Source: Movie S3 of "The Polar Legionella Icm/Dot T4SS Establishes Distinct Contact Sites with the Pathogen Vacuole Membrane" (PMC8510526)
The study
The authors infect amoebae and human cells with L. pneumophila and use electron and fluorescence microscopy to examine how the bacterium, and its Icm/Dot type IV secretion system at the cell poles, relates to the membrane of the vacuole that holds it.

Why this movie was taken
It is one of three live recordings (wild type, ΔicmT, ΔicmK) made to follow bacteria within their vacuoles. Here the bacterium is the ΔicmK mutant, which lacks an outer membrane component and does not assemble the secretion system. The host is the amoeba Dictyostelium discoideum Ax3, infected for 2 h (MOI 5). It produces P4C-mCherry, a probe for the lipid PtdIns(4)P, and AmtA-GFP, an endosomal marker; the bacteria produce mCerulean. The colours are not stated for the movie; most likely orange is P4C-mCherry, green AmtA-GFP and blue the bacterium. Single panel, confocal, deconvolved. Recordings last about 60 s; the printed clock runs from 0 to 58 s. Scale bar 1 µm.

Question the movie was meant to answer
How does the bacterium behave within its vacuole over a minute, and how do its two poles relate to the vacuole membrane?

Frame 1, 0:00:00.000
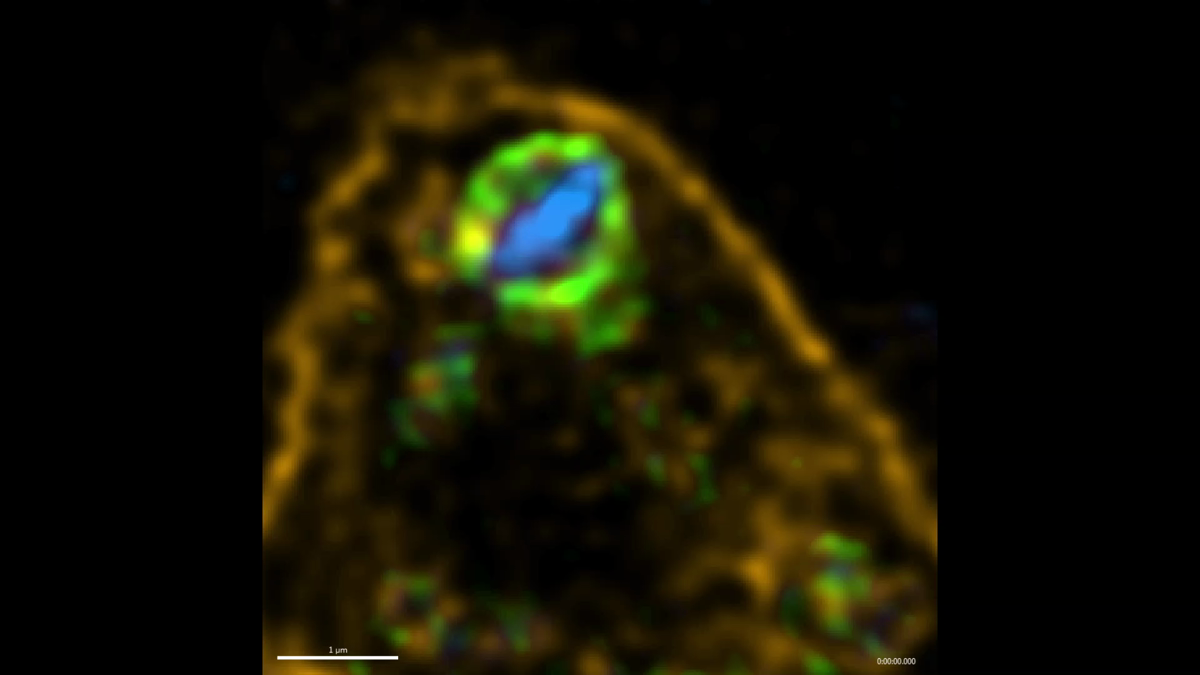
A *Dictyostelium* amoeba has engulfed a *Legionella* cell and holds it in a membrane-bound vacuole close under the plasma membrane. In wild-type infections, the Icm/Dot machine at the bacterial poles injects effectors that divert the vacuole from the degradative endosomal route and help it gain PtdIns(4)P. The ΔicmK bacterium cannot assemble that machine, so the movie asks whether its poles still hold a stable relationship with the membrane, or whether the cell moves freely inside.

Assuming the likely channel assignment, AmtA forms a nearly complete, beaded ring around the mCerulean-labelled rod, so the vacuole carries endosomal membrane protein, as expected for a phagosome the bacterium has not remodelled. P4C mainly lines the plasma membrane, where amoebae normally keep PtdIns(4)P. On the vacuole it overlaps AmtA strongly only in a patch near one pole, which could be local lipid or an adjoining vesicle. Smaller AmtA- and P4C-bearing compartments, probably endosomes, lie deeper in the cytoplasm.

The rod, about 1.3 µm long in this plane, spans the roughly 1.4 µm vacuole. Both poles come close to the membrane while the flanks have space around them. One still image cannot distinguish attachment from a tight fit, and confocal resolution cannot establish contact; movement will be more informative.

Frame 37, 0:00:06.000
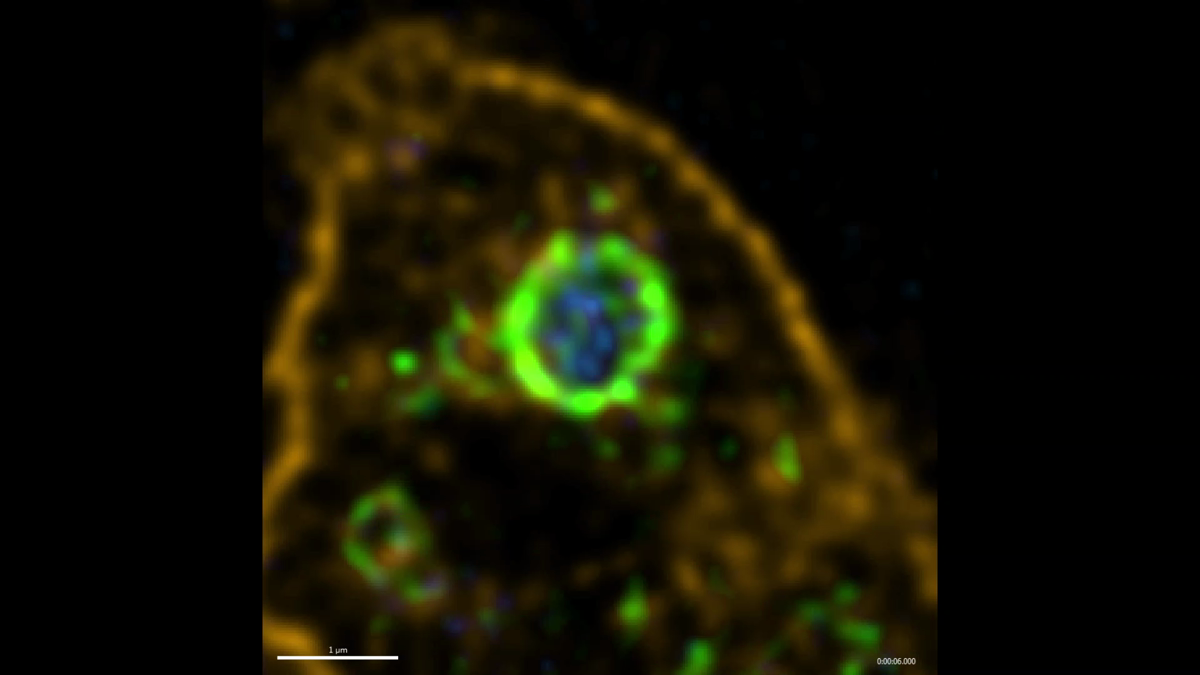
The ΔicmK bacterium does not keep both poles visibly near the membrane. For about two seconds the rod still spans the vacuole; it then appears shorter and compact, briefly lengthens to two lobes, and ends as a dim, patchy mCerulean signal surrounded by space. The AmtA ring is still about 1.4 µm wide and sharp at 6 s, so the vacuole remains well sectioned and the rod has probably tilted or drifted largely out of plane. That suggests loose confinement without firm polar anchoring, although a vacuole rolling with its bacterium would look similar.

The vacuole itself stays near the cell's tip until about 5 s, swaying by some 0.3 µm at 4–5 s, then sits about 0.8 µm deeper a second later while the nearby plasma membrane barely moves. Such a speed would suit microtubule motor transport, though cytoplasmic flow is possible.

P4C resolves into a small ring-shaped compartment beside the vacuole, favouring an adjoining vesicle as the source of the earlier overlap. The vacuole stays AmtA-rich and mostly P4C-poor.

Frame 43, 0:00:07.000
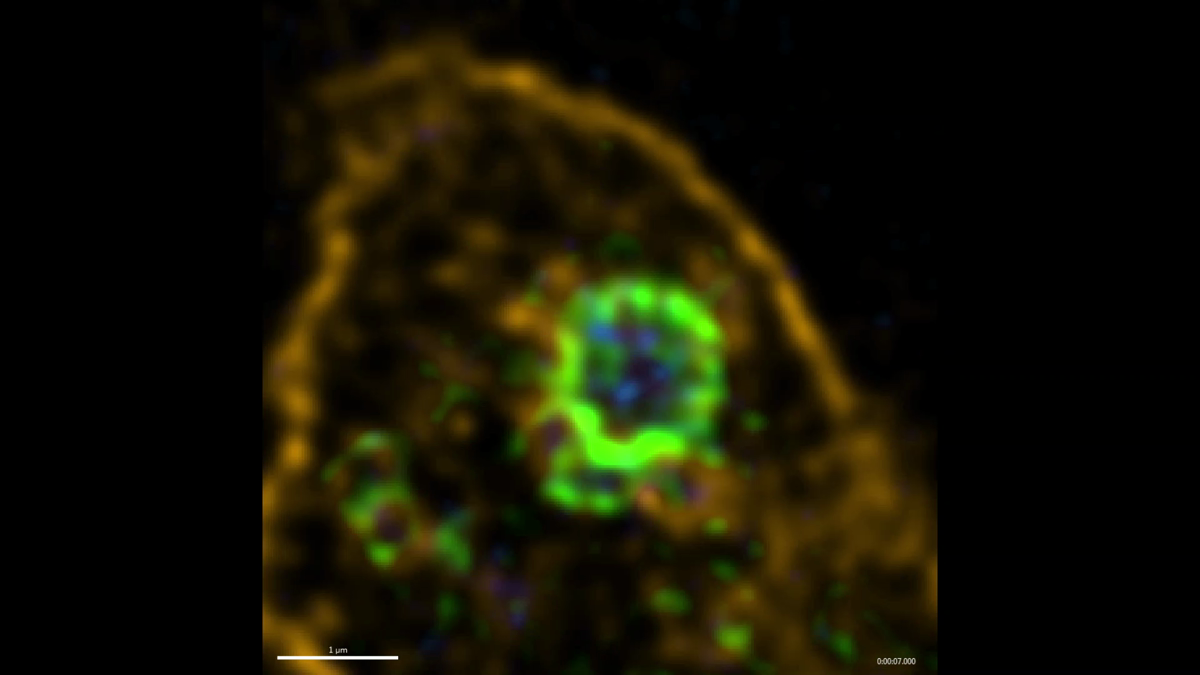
The vacuole keeps travelling, moving about 0.6 µm further from the cell tip and toward one flank within a second, while the nearby plasma membrane barely shifts. The host is therefore moving the whole compartment through its cytoplasm. Two successive fast steps fit motor transport a little better, although cytoplasmic flow remains possible.

On its deeper side the vacuole now abuts several small compartments, one AmtA-bearing and one or two with P4C around them. Its wall there is scalloped and AmtA-bright, probably because neighbours press into it and two AmtA membranes overlap within the resolution limit. This is the endosomal company a phagosome without a working secretion system would be expected to keep, but the walls between compartments persist, so fusion is not shown.

The ΔicmK bacterium is reduced to scattered mCerulean spots, with neither pole identifiable. AmtA haze inside the ring hints that the section is now less central, so this frame cannot test polar attachment.

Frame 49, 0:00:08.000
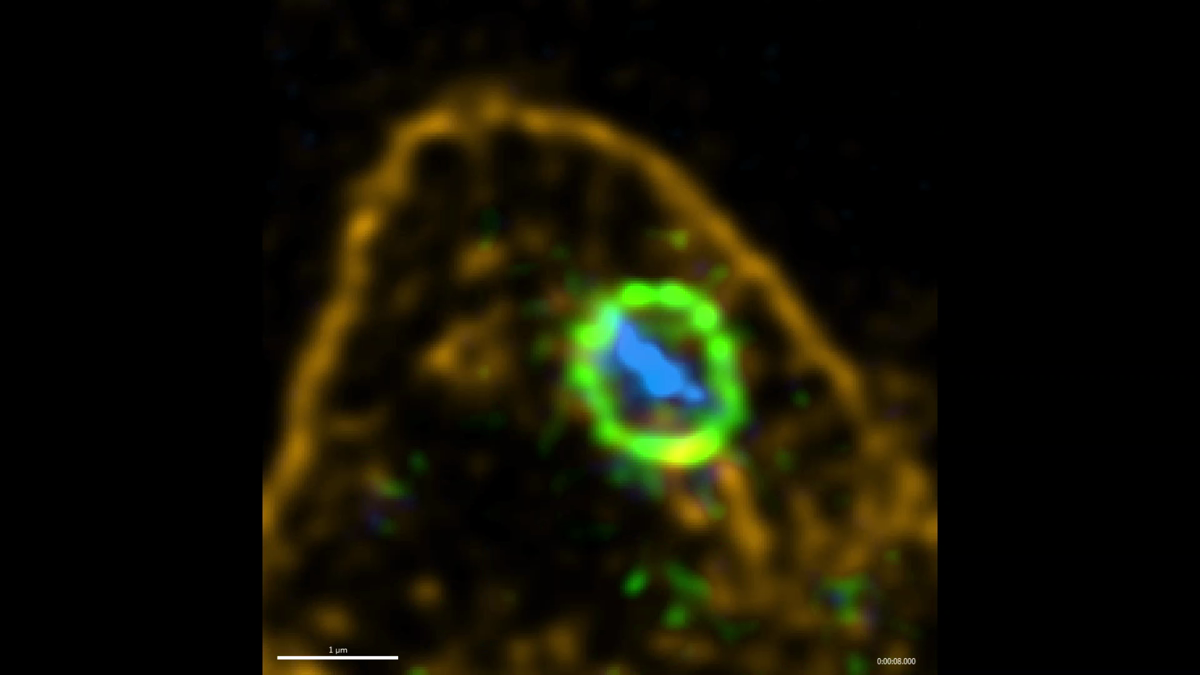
The ΔicmK bacterium is back in the section as a bright mCerulean rod lying obliquely across its vacuole. One pole overlaps the AmtA membrane, while the opposite pole appears to stop about 0.2 µm short of the wall. This is close approach at one end only, and resolution and rod tilt prevent any claim of attachment.

The AmtA ring is sharp, its lumen clear, and its deeper wall smoothly rounded. The neighbouring endosomal compartments have mostly vanished and the cell's outline has drawn in, all within one second. So many simultaneous changes suggest that the cell shifted in depth relative to the focal plane, although endosomes may also have moved away. That weakens my earlier reading of the rod's disappearance as loose tumbling, since off-centre sectioning could explain much of it.

The vacuole moved only about 0.1–0.2 µm, so the fast travel has paused, which would suit intermittent transport or cytoplasmic flow. P4C overlaps AmtA in one patch on the deeper wall, beside P4C-bearing strands, so an adjoining membrane remains the likelier source.

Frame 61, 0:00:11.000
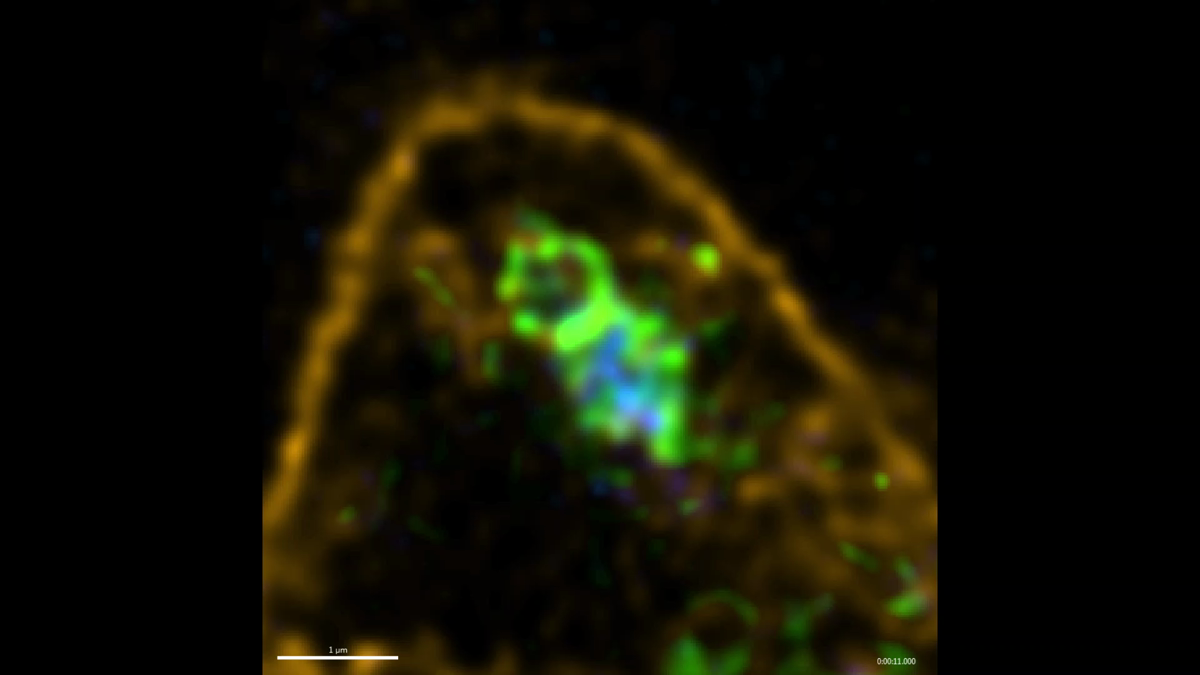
The bacterium's vacuole is now flush against a second AmtA-bearing compartment, which first appears on its tip-ward side about a second into the interval. By 11 s that compartment is a distinct ring about 0.9 µm across, with no clear rod inside. The shared wall is thick and AmtA-bright in both views of the pair, as expected from two apposed membranes. This fits an endosome docked to a phagosome, but no opening is visible, so fusion is not shown; a lobe of the same vacuole is also possible. The neighbour could have moved or enlarged, or simply entered the section.

The ΔicmK rod changes from one bright body to patchy mCerulean, but a dimmer end still reaches the wall facing the neighbour at 9 and 11 s. Its axis turns about 20° between those times, and the line joining the two compartments turns about as far in the same sense, so the pair may simply be rolling with the bacterium inside. AmtA now fills the vacuole's outline, suggesting a grazing section or a deformed wall, so polar contact remains untestable. The vacuole drifts only about 0.3 µm away from the nearby flank, much slower than its earlier bursts.

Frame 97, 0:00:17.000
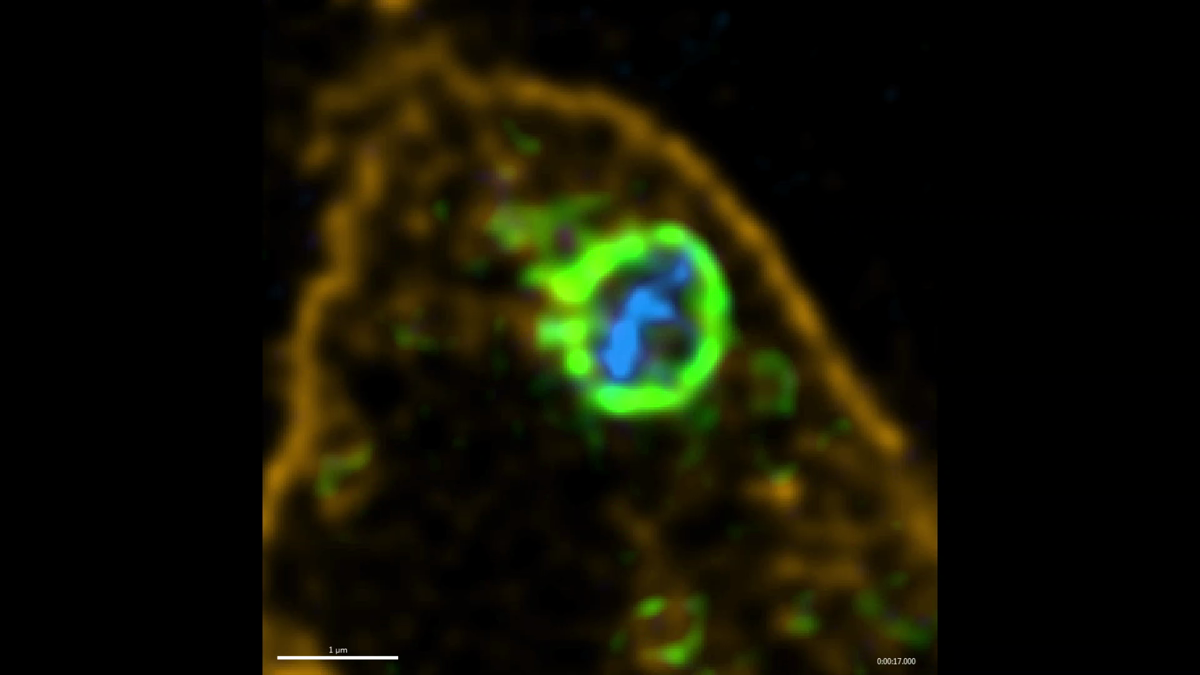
The ΔicmK bacterium changes orientation inside its vacuole, as a cell without fixed polar anchors would. From 11 to 13 s the mCerulean rod slants one way, with one end at the wall shared with the docked AmtA compartment. By 14 s it slants about 35–40° the other way and that end has left the shared wall; by 17 s the total turn is about 50°. The line joining the two compartments swings about 20° with it at first, then swings back and ends within about 10° of its 13 s direction. The rod therefore probably turned relative to the vacuole, since rolling of the pair in the plane cannot account for the whole change. Tilt, or rolling beneath a stationary neighbour, remains possible.

At 17 s the vacuole reappears as a clean AmtA ring about 1.4–1.5 µm across, some 0.4 µm nearer the tip and flank than at 15 s, so its earlier filled look was probably a grazing section or temporary deformation. Both poles again approach the wall while the flanks stay clear, consistent with a rod fitting closely into its vacuole.

The neighbour's ring vanishes in that last second, leaving AmtA-bright lobes on the same side. Fusion is possible, but the cell's outline changes too, and movement out of section explains this equally well. P4C remains sparse on the vacuole.

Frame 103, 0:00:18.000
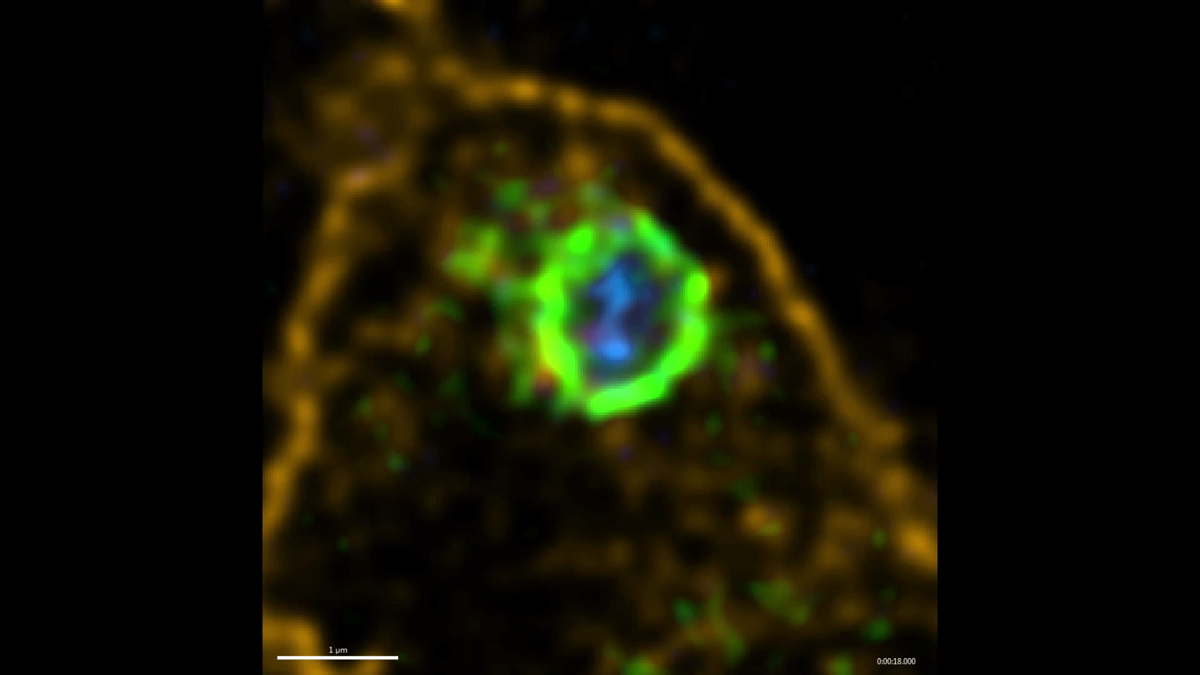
The ΔicmK bacterium tilts in its vacuole, so that neither bright end reaches the visible wall. Within a second the mCerulean rod swings about 25–30°, while the neighbour's AmtA lobes shift only about 10° around the vacuole, and its visible length falls from roughly 1.2 to 0.8 µm. About 0.2 µm of lumen, faintly mCerulean on the deeper side, separates each bright end from the AmtA membrane. This does not mean that both poles have let go. A rod earlier about 1.3 µm long in a lumen scarcely longer cannot clear the wall by that much at both ends while lying flat; it is dimmer too, so its poles probably lie above and below the plane, where they could still touch membrane. The swing itself favours a mobile bacterium.

The vacuole moves only about 0.2 µm. Its AmtA ring stays close to its earlier size but becomes more angular and fainter on the tip-ward side, where the lobes are now scattered AmtA and P4C spots. Since the ring shows no clear enlargement, fusion with the former neighbour gains no support. Deeper endosomes also vanish and the cell tip looks different, so a change in depth probably contributes. P4C on the vacuole remains limited to small patches.

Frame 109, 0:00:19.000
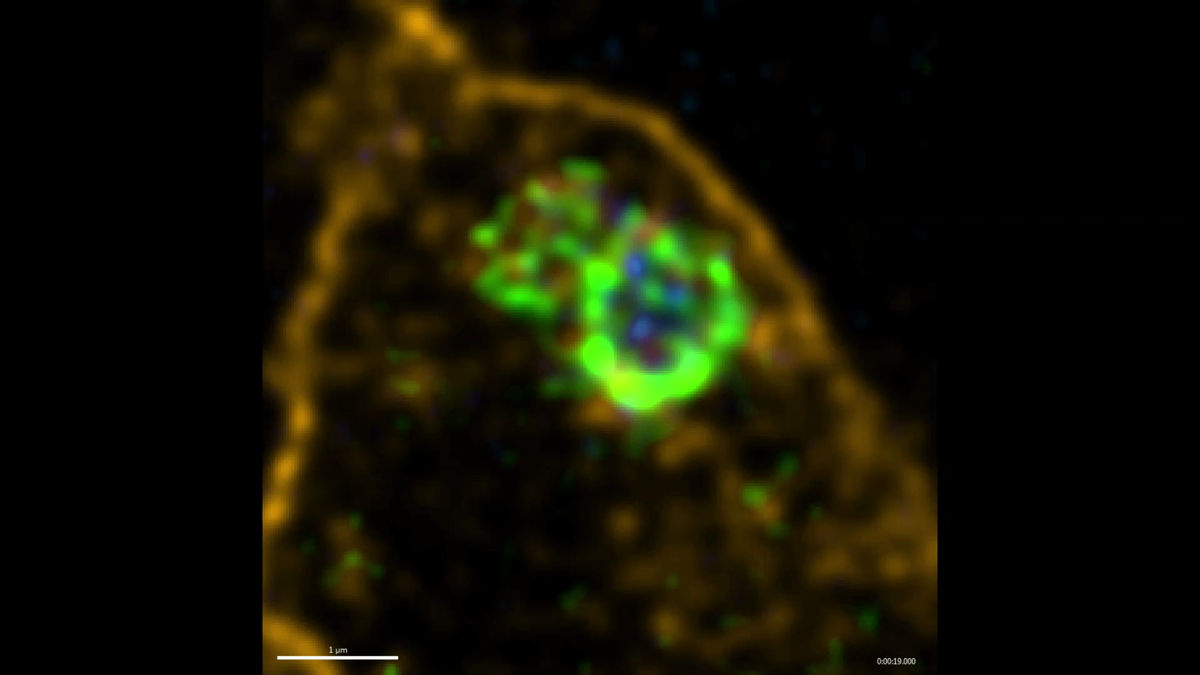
The AmtA-bearing neighbour is back beside the bacterium's vacuole as a beaded outline about 1 µm across, with P4C spots among the beads. Its return within a second makes the fusion I left open at 17 s unlikely: the compartment had probably slipped out of section, and it still has a boundary of its own. The simplest reading is an endosome that stays docked, although a connection out of plane, or a lobe of the same vacuole, cannot be excluded.

The vacuole has moved about 0.3–0.4 µm toward the nearby flank, while the plasma membrane shifts much less, so the cytoplasm is carrying it again after the pause. Its deeper wall is thicker and AmtA-bright, with a small P4C overlap beside P4C-bearing material, perhaps an obliquely cut wall or an apposed vesicle.

The ΔicmK bacterium is reduced to about three dim mCerulean spots amid AmtA signal inside the ring. That suggests a less central section, so neither pole can be placed and this second says nothing about anchoring.

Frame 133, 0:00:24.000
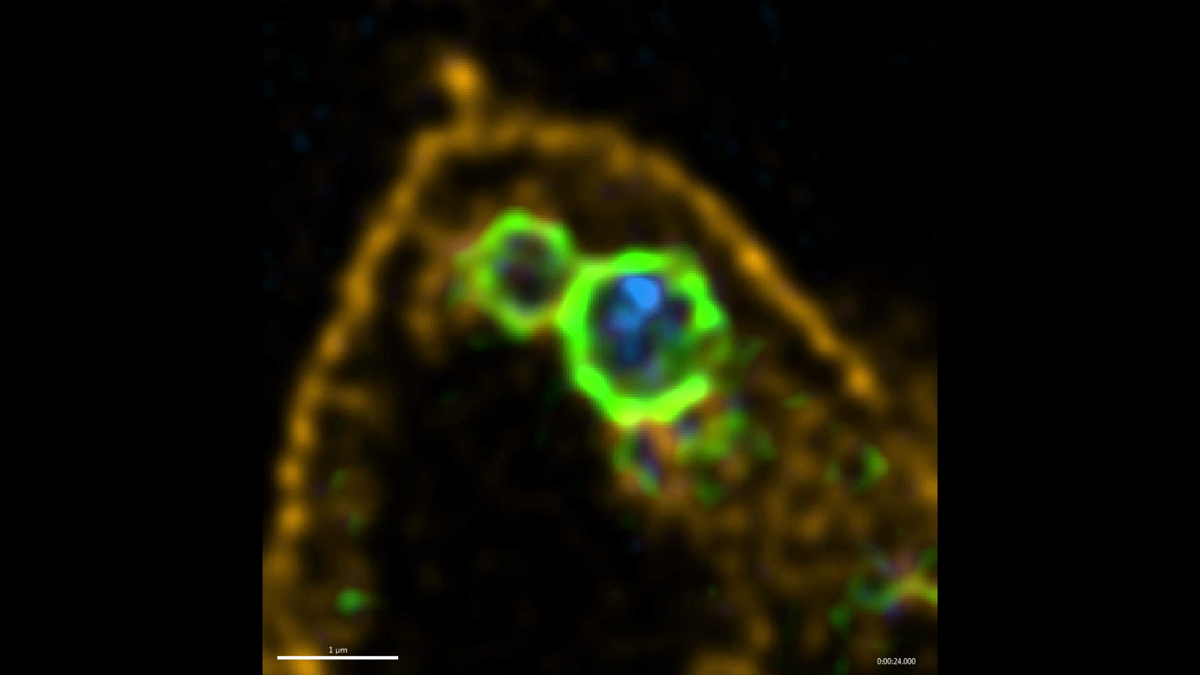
The host still holds the bacterium's vacuole and its AmtA-bearing neighbour as two docked but separate compartments. The neighbour is scattered beads until 22 s. By 23 s it is a ring with its own dark lumen, and at 24 s two nearly complete rings touch at one narrow spot. This makes the lobe I left open less likely and supports a docked endosome, although an out-of-plane connection remains possible. Small AmtA- and P4C-bearing compartments again abut the deeper wall, where P4C overlaps AmtA, so PtdIns(4)P need not be in the vacuole's own membrane.

The ΔicmK bacterium goes from a faint mCerulean streak at 22 s to a bright, compact body close to the tip-ward wall, with a dimmer part ending about 0.3 µm short of the deeper wall. It is probably tilted, with at most one visible end near the membrane; attachment is untestable.

The vacuole shifts only about 0.2 µm net, without sustained travel. The host's tip is more active: a slender P4C-lined projection with a bright end, already present at 19 s, is a short stalk with a knob by 24 s, while the membrane at its base draws in by about 0.3 µm. It may be a filopodium or retraction fibre shortening, or turning out of the section.

